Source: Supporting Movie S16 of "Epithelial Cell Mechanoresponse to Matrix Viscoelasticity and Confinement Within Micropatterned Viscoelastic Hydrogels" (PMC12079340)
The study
The authors make polyacrylamide hydrogels in which stiffness and stress relaxation are tuned separately (soft, about 0.3 kPa, or stiff, about 3 kPa; elastic or viscoelastic). They coat them with fibronectin, evenly or in narrow lines, and study how single human breast epithelial cells (MCF-10A) spread, adhere and migrate on them.

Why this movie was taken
It is one of four movies of talin-GFP, a focal adhesion marker, in cells on evenly coated gels, one per gel type. This one is the stiff viscoelastic gel. It shows a single MCF-10A cell expressing talin-GFP (CellLight BacMam 2.0), filmed with a 100x objective. There is one panel, in grey with signal dark on a light background. Frames are 15 s apart for 30 min; the printed clock is mm:ss. Scale bar 10 µm. The file number (s014) differs from the movie number; the identification rests on the file's caption.

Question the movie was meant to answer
How does the talin-GFP signal behave over 30 min in a cell on this gel, and does the cell change shape or position?

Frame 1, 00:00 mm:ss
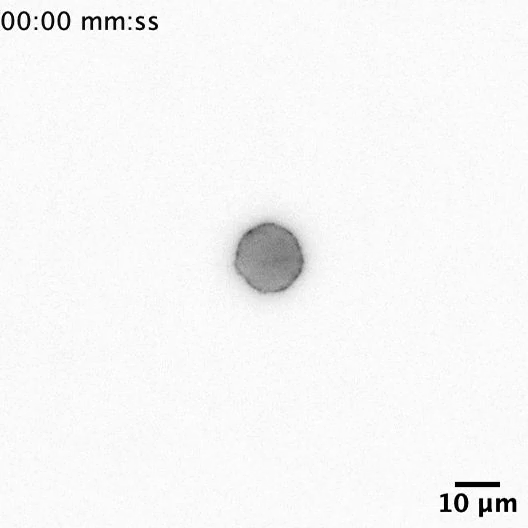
A single MCF-10A breast epithelial cell sits on a fibronectin-coated gel of about 3 kPa that relaxes under sustained load. Such a cell grips fibronectin through integrins. Talin binds the integrin tails and links them to actin, and when actomyosin pulls, talin stretches and exposes vinculin sites that reinforce the adhesion. In other systems this clutch needs the matrix to resist long enough for force to build, so a gel that dissipates stress may let adhesions stall or turn over before they mature. The movie asks whether talin gathers into lasting adhesions here, and whether the cell spreads or moves.

At the start the cell is rounded and barely spread, about 15 µm across, with no lamellipodium or front-rear polarity. Talin-GFP is mostly diffuse through the cell body, as expected of a large cytosolic, autoinhibited pool, with a thin, slightly beaded enrichment along the rim. None of the elongated, inward-pointing streaks of mature focal adhesions are visible. The rim may hold small nascent adhesions at the contact edge, or talin at the cell cortex; one focal plane cannot separate these. Low traction on a relaxing matrix probably favours this rounded state, though recent attachment or poor health could also explain it.

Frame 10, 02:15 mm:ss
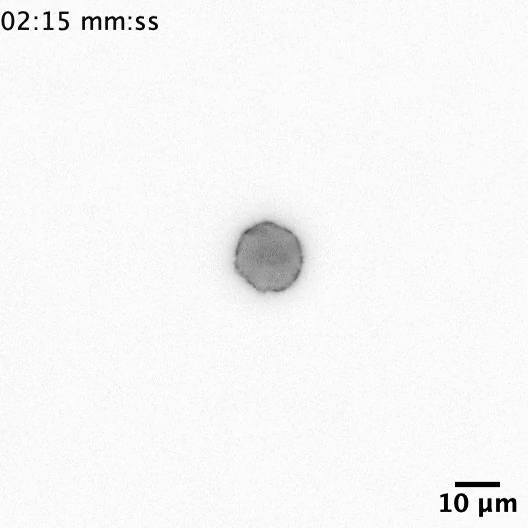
The cell is reshaping its edge without spreading or travelling. Over these two minutes its diameter and position hold, but the smooth outline becomes gently angular: the margin flattens along two opposite flanks and a small notch forms at one end. The change builds gradually and persists from about one minute on, so it exceeds frame-to-frame flicker. Actomyosin tension in the cortex is probably pulling the edge inward between points that resist, whether small adhesions or stiffer stretches of cortex. Weak, local membrane protrusion would give a similar outline.

Talin-GFP stays as a thin, uneven rim around a diffuse pool, and no patch grows into an elongated adhesion. The cell therefore has an active edge but shows no sign of adhesion maturing under load. The diffuse signal becomes somewhat denser near the centre, which more likely reflects a shift in cell thickness or contents than talin recruitment to the gel.

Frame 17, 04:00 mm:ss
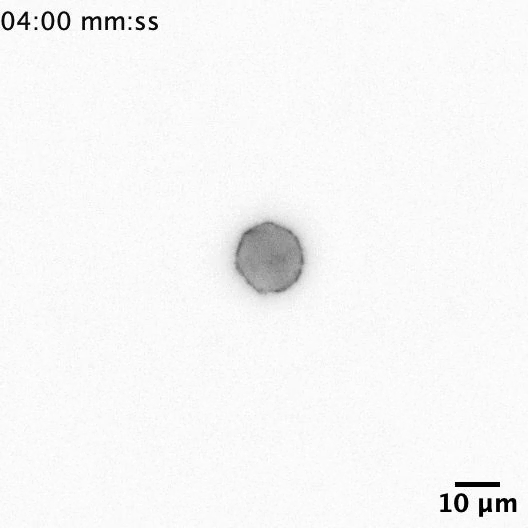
The cell is holding the angular shape it had made, neither spreading, rounding up again nor crawling. The same corners, flattened flanks and small notch persist for nearly two minutes while the diameter stays about 15 µm. Membrane ruffles or blebs usually come and go faster than this, so the outline is more likely a slowly changing balance between cortical tension and points that resist it. Those points could be small adhesions, but a locally stiffer cortex would do the same.

Talin-GFP keeps its thin, uneven rim, and no spot lengthens inward, so adhesions still show no visible maturation under load. Inside, the denser central zone becomes smaller and shifts off-centre over about a minute while the rim barely changes. An adhesion gripping the gel would tend to stay put, so this supports the earlier reading that the density reflects cell contents or thickness, probably cytoplasm or organelles rearranging, though a slight focus change could contribute.

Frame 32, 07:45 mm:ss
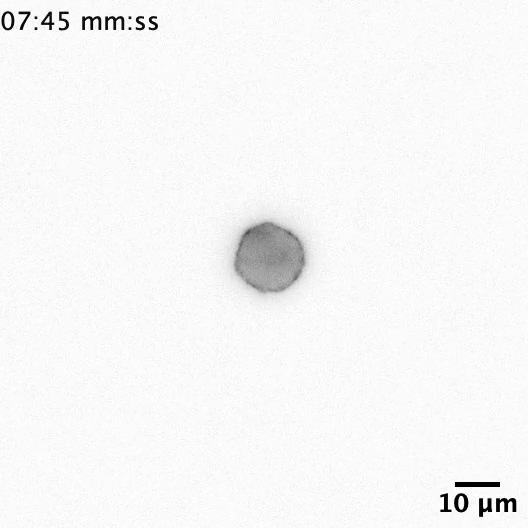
The cell is redistributing the balance of forces along its margin, still without spreading or crawling. It broadens by well under a micrometre across one axis and shortens slightly along the other, so its area and position barely change. The corner opposite the notch stays put as a neighbouring flank straightens, whereas the notch itself becomes shallower. In the last minute a second corner starts to push out between that first corner and the notch, nearer the notch, to about a quarter of a micrometre beyond the mean outline. A straight edge between lasting corners fits cortical tension pulling between points that hold, perhaps small adhesions, but stiffer cortex could produce the same shape.

Talin-GFP does not settle the matter: the rim remains thin and beaded, without a streak growing inward at either corner. Near the first corner the diffuse signal becomes denser relative to the rest of the cell, and an off-centre patch persists inside. Both are broad and soft-edged, so they more likely reflect local thickness or redistributed cytoplasm than adhesion assembly, though a slight focus change could contribute.

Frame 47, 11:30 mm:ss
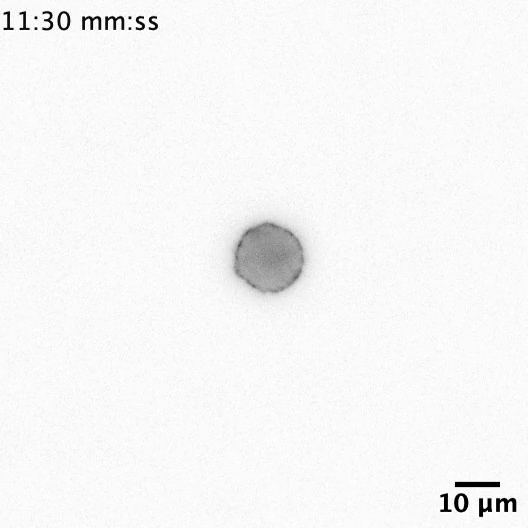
The cell is concentrating its angularity on one side, without spreading or crawling over nearly four minutes. The second corner pushes out to about 0.4 µm beyond the mean outline by 09:30 and holds there. The flank between the two corners dips inward, deepest near 09:30, while the far side relaxes to a smoother arc. Diameter and position stay essentially fixed. Stronger cortical pull on the dipping flank and less tension on the far side would explain this, but the outline alone cannot show whether the corner is gripping the gel.

Talin-GFP changes with the shape. At 08:30 the densest bead lies toward the first corner; by about 10:30 another bead, some 3 µm along the rim on the dipping flank, has strengthened and become the densest, and it remains so at 11:30. The second corner itself stays poor in talin. A contracting stretch of cortex would pack its talin closer, though a small adhesion or a steeper cell wall could look alike. No bead lengthens inward. The broad density near the first corner fades although that corner remains, which supports the reading of thickness or cytoplasm there.

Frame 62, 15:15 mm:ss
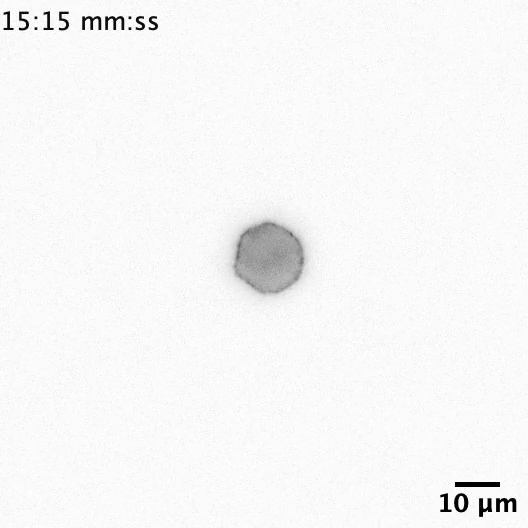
The cell is pulling in the edge beside its sharp second corner, still neither spreading nor crawling. The dip in the flank between the two corners moves closer to the second corner and that stretch straightens, lying about 0.4 µm inside the mean outline by 15:15. The flank on the corner's other side is also nearly straight and ends in a blunter corner near the old notch. Diameter and position barely change, so cortical tension is probably being redistributed around a cell of roughly constant size.

Talin-GFP gathers along the edge that is pulled in: from about 13:30 several beads there thicken into a short row along the rim, rising by more than half relative to the cell interior. The corner between the two straight edges stays talin-poor. Adhesions holding the corner would be expected to show the opposite pattern, so this favours contraction of a talin-rich stretch of cortex, although a steeper wall could add to the signal and tiny or out-of-focus adhesions could be missed. The row runs along the margin and no bead lengthens inward, so adhesion maturation remains undetected. The internal density becomes more even; its fainter signal is at least partly bleaching, because rim and interior fade together.

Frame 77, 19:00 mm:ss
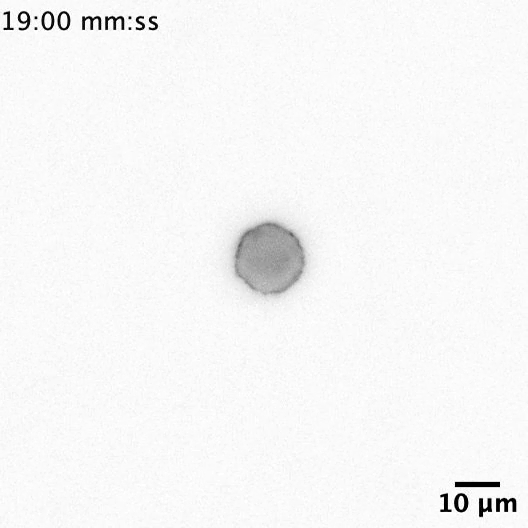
The cell is relaxing the uneven tension that had kept it polygonal and becomes rounder without spreading or crawling. The edge between the two corners is still drawn in until about 16:15, deepest near 15:45, then bows out by roughly 0.3 µm over the next two minutes. The second corner blunts but does not vanish: it still projects about a quarter of a micrometre at the same place, with a small dent in the flank toward the old notch. Diameter and position hold, so the cell is probably evening out cortical tension under roughly constant volume.

Talin-GFP follows the edge rather than the corner. The row of beads is densest near 15:45, while the edge is most drawn in, and loosens as the edge bows out, leaving one bead on that flank. The corner shows no talin loss as it blunts. Release of a contracted, talin-rich stretch of cortex explains this most simply; disassembly of weak contacts there could look similar.

The remaining bead, and another on the opposite flank, are present at both ends of the interval in the same places, so small stable clusters are likely, but neither lengthens inward nor draws out the edge. Adhesion maturation remains undetected.

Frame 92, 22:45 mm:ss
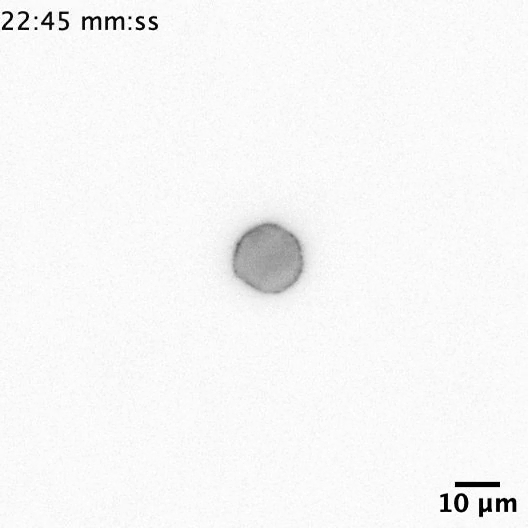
The cell is becoming angular again, and it does so at the same place. The second corner, which had blunted, sharpens from about 0.25 to 0.45 µm beyond the mean outline within a fraction of a micrometre of its earlier site. This time the tension shows on its other side: the flank toward the old notch, which had the small dent, pulls in to one straight edge, while the flank between the two corners bows out. Diameter holds at about 15.5 µm. Fluctuating cortical tension can explain the changing flanks, but a corner that returns to one site suggests something lasting there, such as locally stiffer cortex or a small contact with the gel.

Talin-GFP does not identify it: the corner stays talin-poor, the newly straight edge gains little, and no bead lengthens inward. The bead on the flank between the corners keeps its place and grows more prominent although that flank is no longer drawn in, so it behaves as a stable cluster and not only as packed cortex; an adhesion and a cortical patch would look the same. The whole outline shifts by less than half a micrometre with no protrusion ahead of it, so slight rocking or stage drift is likelier than crawling.

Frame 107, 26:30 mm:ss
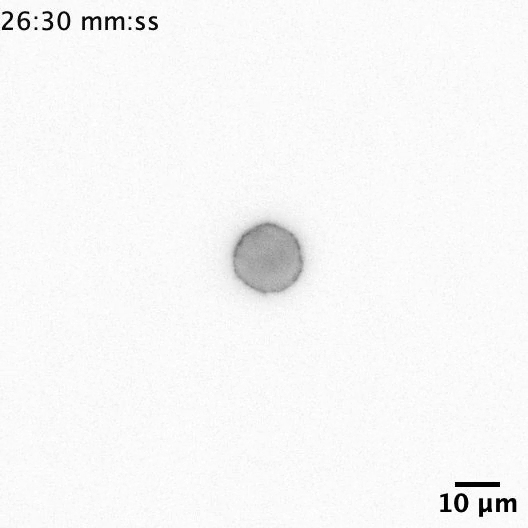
The cell is relaxing the tight flank it had just formed. The straight edge and its corner are strongest near 23:30 and remain recognisable until about 25:15, then the edge bows outward and the corner blunts, leaving a rounder outline. Diameter stays near 15.5 µm. This is the second time the same corner has sharpened and relaxed over minutes. Slowly fluctuating tension, probably from actomyosin, explains the timing; the fixed site points to a lasting local difference in the cortex or a weak contact that holds and slips.

Talin-GFP shows no local gain or loss at the corner. On the flank between the two corners the talin-dense stretch remains, and its most prominent bead still stands out in the same place, only slightly weaker. It has now kept its position along the rim for about fifteen minutes while the edge around it moved in and out, which strengthens the case for a stable cluster. It still does not lengthen inward, so it shows no sign of maturing under load. The small displacement noted earlier does not build into travel, which again argues against crawling.

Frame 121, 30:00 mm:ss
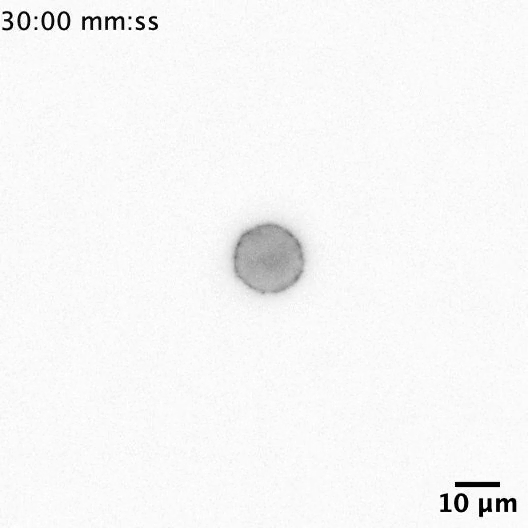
The cell is evening out its margin again and ends the movie close to a circle, still unspread and uncrawled. From about 27:00 the remaining facets soften over two to three minutes into continuous arcs; only a faint swelling remains at the site of the second corner. This extends the relaxation in the previous note and fits cortical tension becoming more uniform, though contractility was not measured.

Talin-GFP keeps its thin, beaded rim. The talin-dense stretch on the flank between the corners thins out while that flank bows outward and partly recovers by 30:00, again changing with the edge. No bead grows inward. The central density becomes slightly more distinct, with no change at the rim to match, so it still looks like thickness or cytoplasm.

Over 30 min, then, this cell changes shape subtly and reversibly. Its diameter creeps from about 15.3 to 15.6 µm, too little to count as spreading and within reach of a small focus change, and no adhesion matures. Weak force build-up on a relaxing matrix could explain that. So could recent attachment or poor health, although the retained cytosolic talin-GFP argues against a ruptured cell. This one cell cannot decide.

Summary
A cell grips fibronectin through integrins, and talin links these to actin. Actomyosin pull stretches talin and reinforces the adhesion if the matrix resists long enough. A stress-relaxing gel may let that force dissipate first, but this movie measures neither force nor gel deformation.

The cell stays about 15 µm across and unspread for 30 min. Its outline turns gently polygonal from about 01:00 and is most faceted three times, near 03:00, 16:00 and 23:30, rounding partly by 19:00 and almost fully by 30:00. A corner that emerges near 07:30 sharpens, blunts and sharpens again at the same place until about 26:00. Throughout, talin-GFP forms a thin, beaded rim around a diffuse pool, and no bead becomes an elongated adhesion. The rim is not static: talin gathers along the flank beside that corner when the flank is drawn in, most clearly at 15:45, and loosens as it bows out, while the corner itself stays talin-poor. Slowly fluctuating cortical tension, probably from actomyosin, is the likeliest cause. The fixed corner means a lasting stiff spot or a weak contact remains possible.

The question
The movie answers the descriptive question fairly clearly for this one cell. Talin-GFP remains a beaded rim plus a diffuse pool, with small clusters that keep their place for many minutes but never visibly mature. The cell changes shape slightly and reversibly: compare 00:00, 03:00, 15:45, 19:00, 23:30 and 30:00. It neither spreads nor crawls; its displacement of less than half a micrometre could be rocking or drift, and its 2% gain in diameter could be a focus change.

It answers only partly whether adhesions are absent, because one focal plane could miss small basal contacts. Other movies from the study help with context. With the same marker, the cells on the stiff elastic (S15) and soft viscoelastic (S14) gels are spread and polarised, with strong talin patches at protruding edges, so the marker can show such accumulations. On the stiff viscoelastic gel, an actin-labelled cell (S10) is also compact and faceted, about 22 µm across, and cells in a 15 h movie (S2) mostly stay compact and near their starting places. Compactness there is therefore not peculiar to this cell, though this one is smaller still. Single examples cannot show that viscoelasticity causes this state: that needs more cells, time since plating and a viability check.

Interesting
1. The same corner sharpens twice at one site, near 15:00 and 23:30, and the flank between it and the early notch is flattened at 04:00, 15:15 and 22:45. This could mean a lasting local stiffness difference or a hidden contact, and it tempers a purely fluctuating-cortex reading. Confidence is high for the recurrence, low for the cause. Test: film F-actin and myosin with TIRF (total internal reflection) at the base, then inhibit myosin or block integrins.

2. Rim talin rises where the edge moves in and falls where it moves out, a modest link over the whole movie that disappears when the two records are shifted in time. The rim may thus report contracting cortical actin more than adhesions, although a steeper cell wall could add signal. The CellLight construct may carry only talin's C-terminal, actin-binding part, which should be checked with the supplier; if so, the diffuse pool need not be autoinhibited talin. Such a part could still mark adhesions, because this module also targets talin1 to focal adhesions (PMC1702346). Confidence is moderate for the link, low for the cause. Test: compare with full-length talin, paxillin and F-actin, and use latrunculin.

3. Signal falls by about a quarter in the diffuse pool and slightly less at the rim between 00:00 and 30:00. Such parallel loss is most simply bleaching of the whole cell, with little evidence of slower exchange at the rim. One bead nevertheless keeps its place from about 11:00 to the end, so some talin may be held there. Confidence is moderate for its persistence, low for what it is. Test: FRAP (recovery after photobleaching) on that bead and on the diffuse pool, with raw intensities and a bleaching control.

